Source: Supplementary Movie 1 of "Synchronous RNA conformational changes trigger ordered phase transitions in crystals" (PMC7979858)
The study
The authors use polarized video microscopy, atomic force microscopy and X-ray free electron laser diffraction to follow crystals of the adenine riboswitch aptamer RNA (riboA) when their ligand, adenine, is added. There are no cells; this is purified RNA in crystal form.

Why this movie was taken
It is the direct optical recording of one plate-like crystal (roughly 25 µm across, about 1 µm thick) on poly-D-lysine-coated glass in stabilization buffer. An equal volume of 2 mM adenine is added, giving 1 mM. The crystal sits between polarizers under a ×100 objective; brightness is transmitted light, which depends on the crystal's birefringence. The colours are enhancement, not a fluorescent marker. Single panel. The clock printed in the frames runs from 0 to 584.1 s (the supplement says about 24 min); the exact delay between adenine addition and time zero is unsure. The crystal face is given as ac in the supplement but ab in the matching figure. Scale bar 5 µm.

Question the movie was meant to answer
Does the crystal's brightness or physical appearance change after ligand is added, and if so when, where and how uniformly?

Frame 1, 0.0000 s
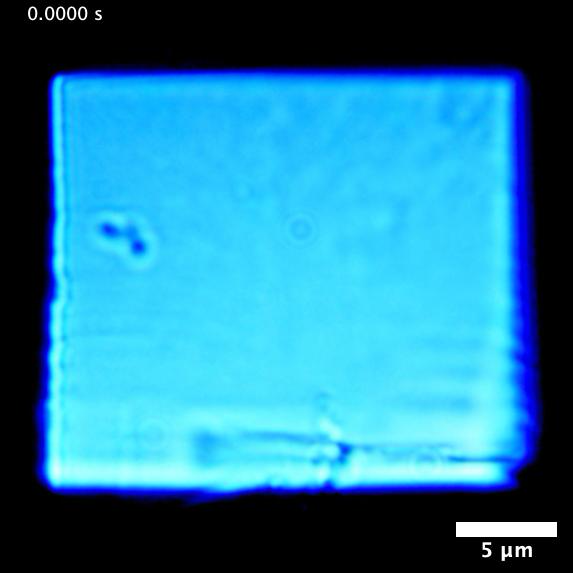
The crystal is a thin lattice of identical riboA aptamers, the ligand-sensing domain of an adenine riboswitch. From other work, each RNA folds into three helices around a junction, with two hairpin loops kissing at the far end. Without ligand the junction is flexible and samples more than one conformation; adenine pairs with a uridine there, and the junction closes around it. In the whole riboswitch this helps control gene expression, but here the RNA is only packed against its neighbours. Adenine should diffuse through the solvent channels, probably crossing the 1 µm thickness faster than the edge-to-edge distance. The experiment asks whether many molecules switching together alter the lattice, and so its birefringence.

At clock zero the RNA is still well ordered: the whole plate transmits light between the polarizers, with straight, nearly right-angled edges. It is probably largely ligand-free, though the uncertain delay means adenine may already be entering. The plate is not perfectly uniform. Transmission rises gradually toward the lower edge, plausibly from differences in thickness, and that edge already carries crack-like lines and a chipped corner. These defects predate any change we will see and could give adenine easier entry or concentrate strain, so they are worth watching.

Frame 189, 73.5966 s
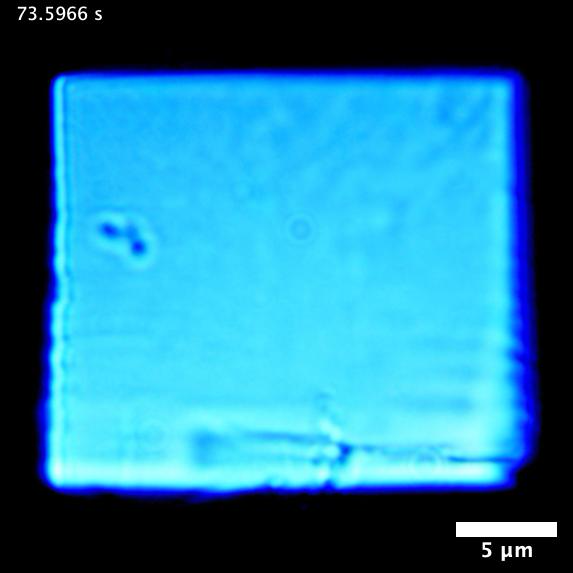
The RNA lattice holds its starting state for these 74 s: the plate transmits the same light to within half a per cent, keeps its square corners, and shows no darkening spreading inward from any face. The cracks near the lower edge have neither lengthened nor opened. The only drift is at the margins, where the plate narrows by about 0.1 µm from side to side while marks in its interior stay put; slight dissolution, contraction near the faces or a small focus drift could each do that.

This steadiness does not mean that nothing is happening in the RNA. In crystals like these, diffusion is expected to take milliseconds, and the delay is attributed to the slow build-up of ligand-bound molecules still held in the old packing (PMC8248999). If adenine has reached this crystal, some junctions may already have bound it and shifted locally, and average birefringence would barely register such small rearrangements. Slow mixing above the crystal could also explain the lag, and brightness alone cannot separate the two.

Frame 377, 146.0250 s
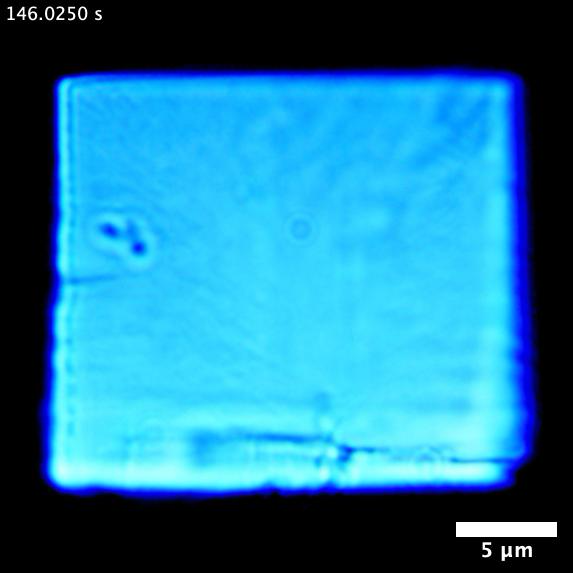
The RNA lattice has begun to give way mechanically while keeping most of its order. The lag ends softly: transmission starts to slip from about 120 s and is down a few per cent by 146 s. At about 140 s a crack appears at the left edge, and by 146 s it runs roughly 3 µm inward, while faint oblique striations appear in the interior. The slow narrowing of the plate continues, to about 0.2 to 0.3 µm in total, with no change in its length; it predates the crack, so it is not recoil from it.

A long lag followed by cracking suggests stored strain. Probably, adenine-bound junctions accumulate and push against packing contacts until neighbouring rows of RNA slip or separate. Earlier X-ray work found that adenine converts these crystals from a monoclinic to a triclinic and then an orthorhombic lattice (PMC8256710), but no such conversion is proven here, and no dark front crosses the plate. Osmotic or handling stress could also crack it. The old lower crack looks sharper, yet the new one formed away from it, so existing damage did not alone decide where failure began.

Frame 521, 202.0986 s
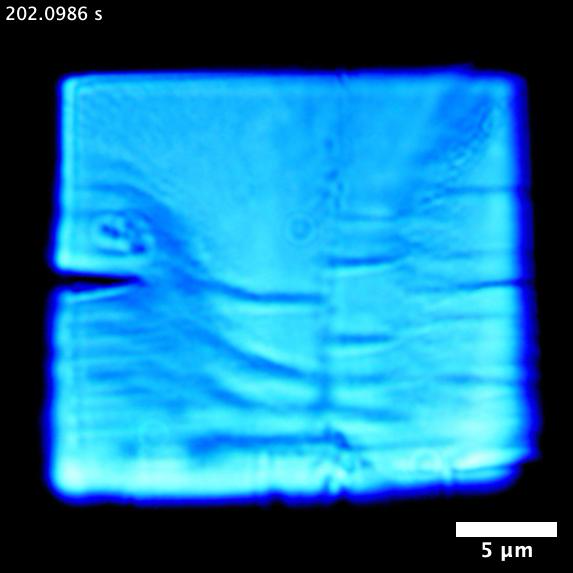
The RNA lattice is now deforming as a connected solid, and the failure is accelerating. The left-edge crack first darkens, then opens from about 158 s, reaching roughly 0.4 µm at its mouth by 165 s and nearly 1 µm by 202 s, while lengthening only to about 4 µm. The lower edge moves outward by about 0.4 to 0.5 µm along most of its length, least near the chipped right end, so the plate is stretching or parting across the crack.

Over the same period darker bands roughly parallel to the crack spread through the lower half and in from the right edge, with only faint traces before about 165 s. The left interior below the crack loses about a seventh of its transmission, while the upper middle stays smooth and bright. Many bands stop at a central seam. This suggests directional strain relieved along preferred lattice planes, with the seam, perhaps a growth-sector boundary, interrupting it. The bands could be slip, buckling or locally reoriented RNA; each would alter transmission.

Adenine-driven junction closure, cooperating through packing contacts, remains the probable driver, though osmotic stress is not excluded. Most of the plate still transmits strongly, so order persists and complete lattice conversion is not shown.

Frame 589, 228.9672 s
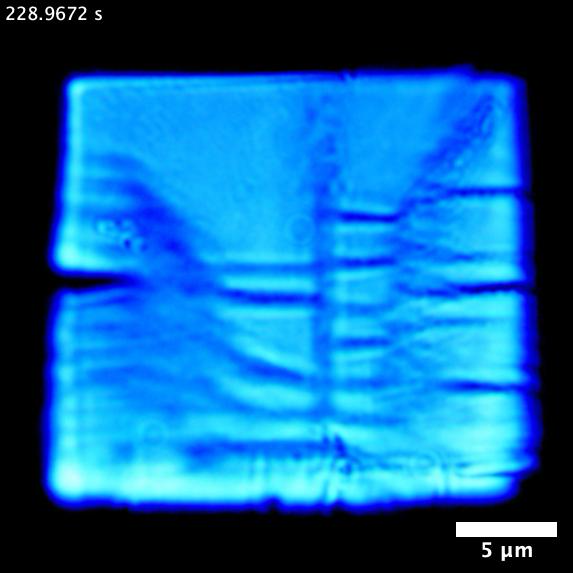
The RNA lattice is now losing birefringence across the whole plate as well as along its bands, the first broad optical change. Transmission drifts down until about 218 s, then the fall more than doubles within about a second, nearly everywhere at once, and is strongest along the seam and in the lower right. The lower strip and parts of the side margins stay brighter, so this is not a simple dark front moving in from the faces. Probably, many adenine-bound RNAs are reorienting or changing packing together. The steepest part needs caution, though: from the same moment the upper-left edge shifts inward by about 0.3 to 0.4 µm and blurs, while the lower-left corner, right edge and base stay about as sharp and nearly in place. The upper left may therefore be lifting or tilting, and tilt could exaggerate the dimming.

Strain is also finding new outlets. The left crack barely lengthens, while three bands at the right edge darken and sharpen into probable cracks, notching that edge. The base keeps moving outward, by a few tenths of a micrometre. The seam, which first seemed only to interrupt the bands, darkens and widens itself, and a new band reaches it from the left around 220 s: it now looks like a weak zone taking part in the change. Substantial order remains.

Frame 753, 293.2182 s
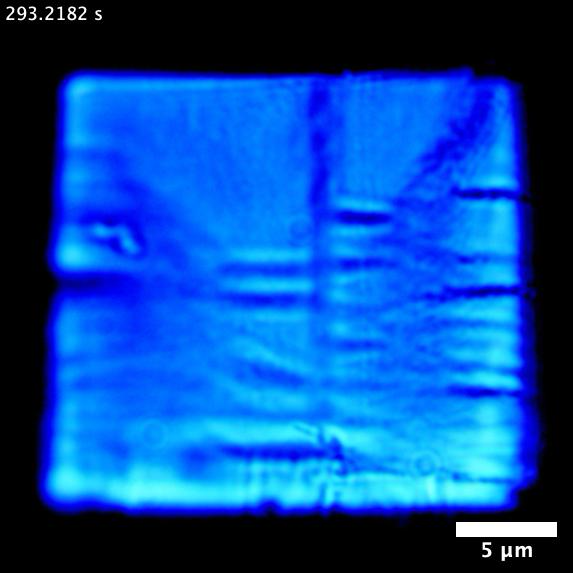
The RNA lattice keeps losing birefringence and lengthening slowly, so packing or orientation is changing without the crystal coming apart. The rapid fall in transmission stops at about 236 s, as abruptly as it began and together with the inward movement of the upper-left edge, which again suggests that tilt added to it. A slower decline then continues until most of the interior is dimmer, and it is this lasting loss that best fits repacking. The lower strip and parts of the side margins stay brightest. The base creeps out by a further 0.2 µm or so, and after about 250 s the upper-left edge begins to move back out.

The strain pattern is changing too. Many fine bands in the lower left soften into the darker background, probably because the RNA between them is now changing as well. Strain remains concentrated elsewhere: the upper seam darkens into a continuous line reaching the top edge, strongest at about 284 s, and the diagonal band at upper right deepens.

Fracture has nearly stopped. The right-edge cracks stay short, the lower-right corner becomes stepped within the first 10 s, and the left crack turns hazy rather than growing, through partial closure or because that side has left the focal plane. Collective adenine-driven repacking fits this gradual phase, but tilt or disorder could also dim the plate, and transmission alone cannot identify a new lattice.

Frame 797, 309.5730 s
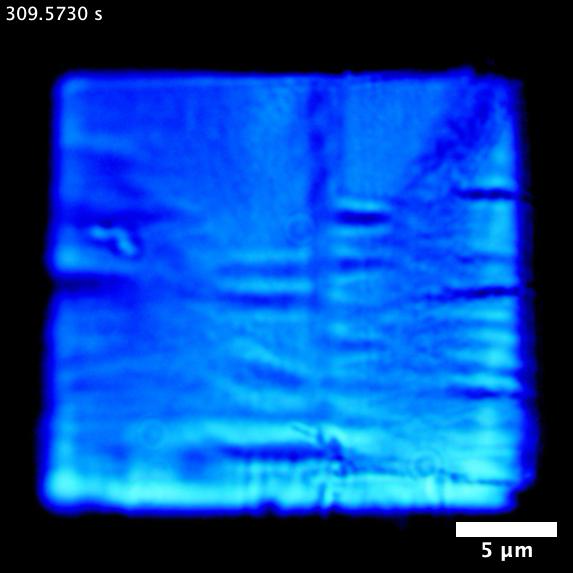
The RNA lattice is still reorganizing, but the change is now concentrated in the upper-left block, between the left crack and the upper seam. Transmission there falls by about 7%, gradually rather than in a step. From about 299 s a dark band just above the bright squiggle strengthens and reaches inward several micrometres, roughly parallel to the older bands. The lower half changes little, so lamp drift is an unlikely cause. Probably this block's RNAs are reorienting or repacking later than their neighbours, with strain gathering along a preferred lattice direction; local tilt could also dim it.

The left edge also moves outward, by about 0.2 to 0.3 µm near the top and 0.1 µm lower down, while the right edge stays nearly still. Part of this comes in a small quick step at about 296 to 298 s, when the whole plate also brightens by 1 to 2%; movement or tilt of the plate explains that better than any reversal of repacking. The rest is slow and partly undoes the earlier inward lean, suggesting that the block is relaxing or expanding. The upper seam fades somewhat and the diagonal band blurs, as if strain were being redistributed. The cracks barely grow, so deformation continues without much new fracture.

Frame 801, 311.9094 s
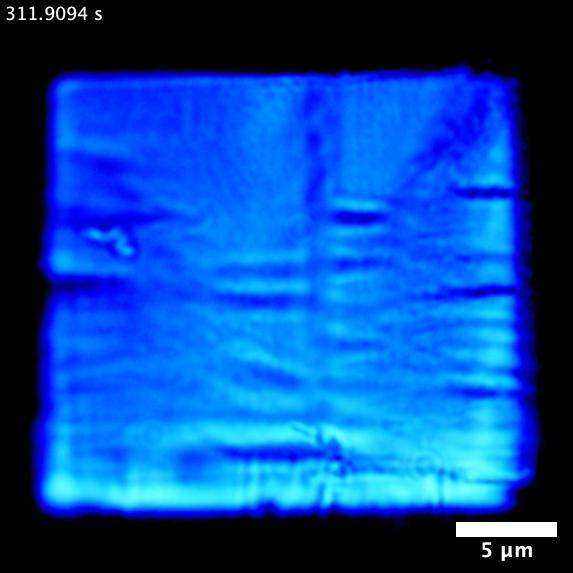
The crystal makes a small, sudden slip rather than another step of gradual darkening. After creeping by less than 0.1 µm it jumps between 310.7 and 311.9 s: its upper part shifts by about 0.15 to 0.2 µm toward the left edge, while the base moves less than 0.05 µm. The left cracks settle slightly as the right-edge cracks rise, so most of this is a rotation of about a third of a degree around the lower edge, with a little extra stretch at the upper-left corner. A simple stage shift would move the base as well.

Probably, strain built up by RNA repacking broke part of the plate's hold on the poly-D-lysine glass, a stick-slip release; a mechanical disturbance could also do it. Because the right edge moves too, this step is not evidence that the upper-left block is expanding. Transmission rises by only about 1%, so no burst of further birefringence loss accompanies the slip, and that rise and the slightly sharper upper-left bands may reflect a small change in height or focus.

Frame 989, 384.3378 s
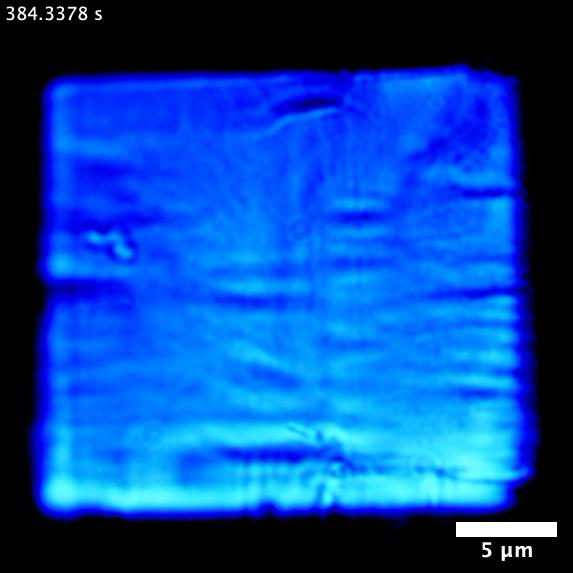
The RNA lattice now fails at the upper seam, where a new crack or buckle forms about 1.5 µm inside the top edge. A faint oblique trace, visible by about 316 s, becomes a dark line crossing the seam at about 327 s and, by 336 s, a dark lens about 3 µm long flanked by a bright line, then hardly grows. The pairing fits separated or locally tilted RNA layers, perhaps raised off the glass.

From the slip until about 336 s, the upper-left edge creeps outward by about 0.2 µm while the right edge and base nearly hold. Unlike the rotation, this suggests real stretching of the upper crystal. The dark seam was already fading before the lens appeared and goes on fading, losing its continuous line to the top edge by 348–360 s. The lens therefore did not start the seam's recovery; a failure along the seam still supports it as a weak zone, and both may follow from the block on its left moving outward.

The upper middle dims gradually until about 345 s, then levels off, and nearby bands soften, so optical differences are evening out. Probably the last slow regions of adenine-bound RNA are repacking, though tilt could contribute. Older cracks barely extend, and the plate still transmits light, so substantial order persists.

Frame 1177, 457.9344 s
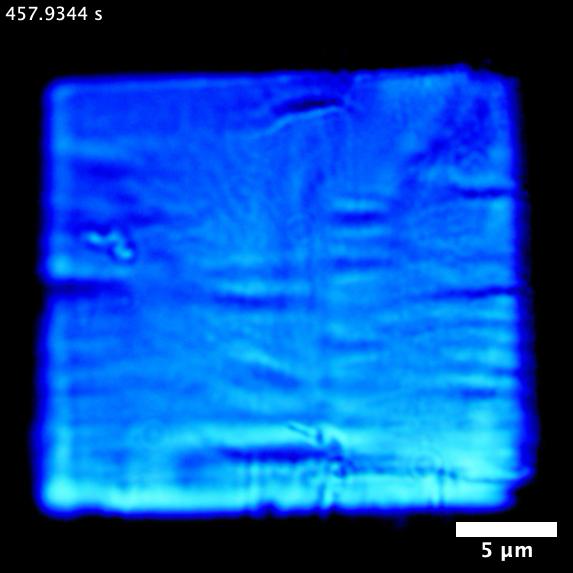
The RNA lattice has stopped losing birefringence and begins, very slowly, to regain some: over these 74 s transmission rises by 2 to 3% in the lower left and lower right and by about 1% above. The crystal keeps its outline, and the lens near the top edge, the left crack and the right-edge cracks neither lengthen nor open. In other riboA crystals, fractures anneal and birefringence gradually increases as the new lattice settles (PMC8256710), so this may be RNAs coming into better register. The unevenness argues against lamp drift alone, but slow settling onto the glass would look similar, and neither trend shows that conversion is complete.

The sharpest local change is at the old damage along the lower edge. Short dark lines, about 1 µm long and at right angles to that edge, strengthen near its right end within about 2 s at 404 s and then persist. Lines at the same place were as strong shortly after the slip and had faded by 384 s, and the lower edge itself sharpens as they return. A small change in height or focus is therefore more likely than new cracking.

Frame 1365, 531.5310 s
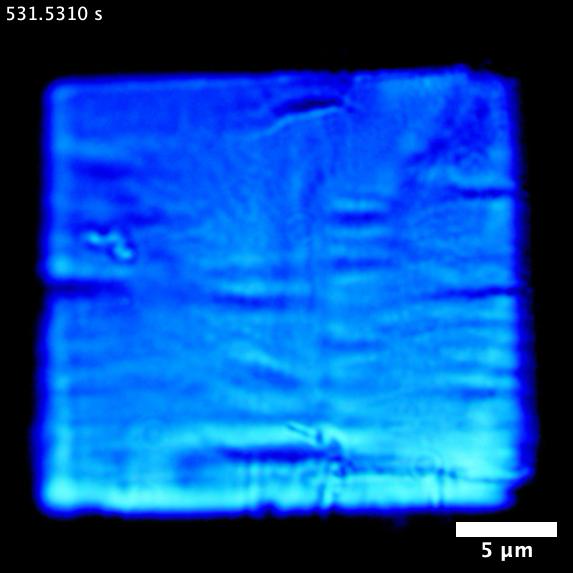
The RNA lattice is now mechanically at rest: over these 74 s the crystal's outline, cracks, bands and lens hold. Transmission is not quite flat, continuing its slow rise by about another 1% in the lower left and lower right and hardly at all above. After changes that once took tens of seconds, roughly 150 s with only this slow gain means that the plate has settled into a long-lived state, still birefringent and therefore still substantially ordered.

Adenine is probably not what limits further change. In solution this aptamer binds it at submicromolar levels, far below the 1 mM supplied, although packing could weaken binding in the crystal. More likely, most RNAs have finished repacking, or neighbouring contacts and the glass hold the rest in place, while the slow brightening reflects gradual ordering. The remaining bands and the lens near the top edge neither relax nor grow, so their distortion looks locked in. The short lines at the lower edge keep a steady strength, but so does the focus there, so their persistence says little about whether they are cracks. Rapid dissolution looks unlikely, and transmission cannot say which lattice this is.

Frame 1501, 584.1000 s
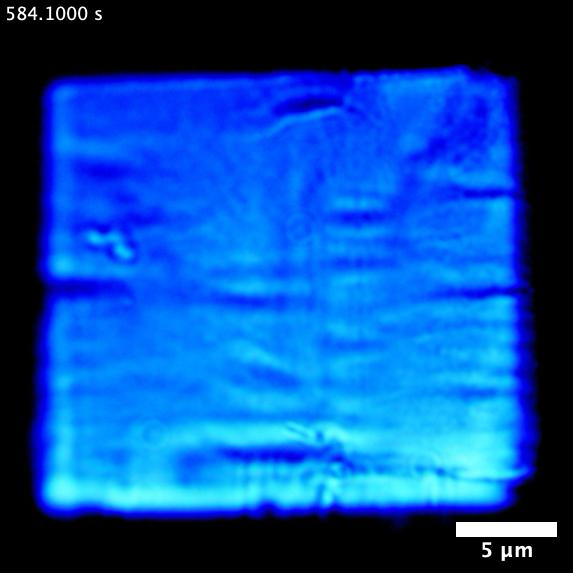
The RNA lattice stays at rest to the end of the recording: its outline, main cracks and top-edge lens hold, while the lower half goes on brightening very slowly, about 1% more. Over the last 200 s the lower left and lower right have regained about 4% in transmission, a small part of what they lost. The short lines at the lower-right edge fade from about 548 s as that edge softens, as expected if small changes in focus control how strongly they show.

Over the whole movie, a quiet lag gave way to cracking and banding, then to broad, uneven dimming that levelled off by about 350 s and has since slightly reversed, while the plate stayed in one piece and birefringent. That sequence fits adenine-bound RNAs straining the old packing until many repacked together, followed by slow settling, with neighbouring contacts and perhaps the glass preserving the plate. Without a ligand-free control or diffraction here, osmotic stress, tilt or disorder remain possible, and the final lattice is unidentified. If the supplement's 24 min is right, every lag and phase lasted about 2.5 times longer than this clock suggests.

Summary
The crystal is a lattice of riboA RNAs whose ligand-binding junctions, from other work, close around adenine. In a lattice, any resulting shape change must be accommodated by neighbouring packing contacts. This movie shows a lag of about 120 to 140 s, in which transmission holds and the plate narrows by only about 0.2 µm, then a left-edge crack at about 140 s. From about 158 to 202 s that crack gaped and dark bands spread, many ending at a central seam. Broad loss of transmission followed, fastest at about 219–236 s, while the upper-left edge moved inward and blurred, so tilt may have added to it; the lower strip and parts of the side margins stayed brighter. The upper left dimmed later (about 299–310 s). The plate slipped abruptly at about 311 s, and a lens-shaped crack or buckle formed across the upper seam at about 327–336 s. Dimming ended by about 350 s; afterwards the outline was nearly still and the lower half slowly brightened. Probably, adenine-bound RNAs strained the old packing until many repacked together, then settled. The plate stayed in one piece and birefringent, so substantial order survived.

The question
Yes: both brightness and appearance change, late and unevenly. Comparing 0 with 202 s shows that cracks and bands come first, at the left edge, then in the lower half and at the right, while most of the plate still transmits strongly. Comparing 202 with 309.6 s shows broad dimming with no simple front from the faces: the lower-left interior is half-dimmed by about 190 s, most of the plate between 215 and 240 s, and the uppermost left last, by about 270–290 s. Between 384 and 584 s structure is nearly unchanged, but the lower left and lower right regain about 4%. The movie answers what changed, where and in what order clearly, but absolute delay only partly: time zero is uncertain, and 24 min would stretch everything about 2.5-fold. It does not by itself show that adenine binding caused the change, nor which lattice resulted. In the paper's photoactivation movie, where light releases adenine without mixing, other riboA crystals also change brightness and bend or shift, which makes mixing stress alone less likely. In published work the monoclinic lattice becomes triclinic, then orthorhombic, and birefringence later recovers (PMC8256710).

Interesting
First, the crystal lengthens by roughly 1 µm (about 5%) across the bands between 0 and 309 s, while its width first narrows by about 1% and ends only 1 to 2% above its start. The repacked lattice may expand mainly along one axis. The lengthening is fairly certain, its cause less so, since open cracks contribute. Compare unit cells by diffraction along indexed axes, and measure crack-free crystals.

Second, many bands stop or shift at the central seam, which later darkens, fades from about 284 s, and is where the late lens forms. It may be a growth-sector boundary separating regions that switch semi-independently. I am moderately sure it affects strain, unsure what it is. Map orientation across it before adenine by microfocus diffraction, and image several crystals.

Third, the upper left moves inward abruptly from 219 s as dimming accelerates, and the upper plate rotates back at 311 s with slight brightening. Attachment to the poly-D-lysine may store strain and delay or limit repacking, and tilt may colour the brightness record. This is a guess; a mechanical knock is possible. Compare free with attached crystals, with ligand-free buffer controls, while tracking focus.

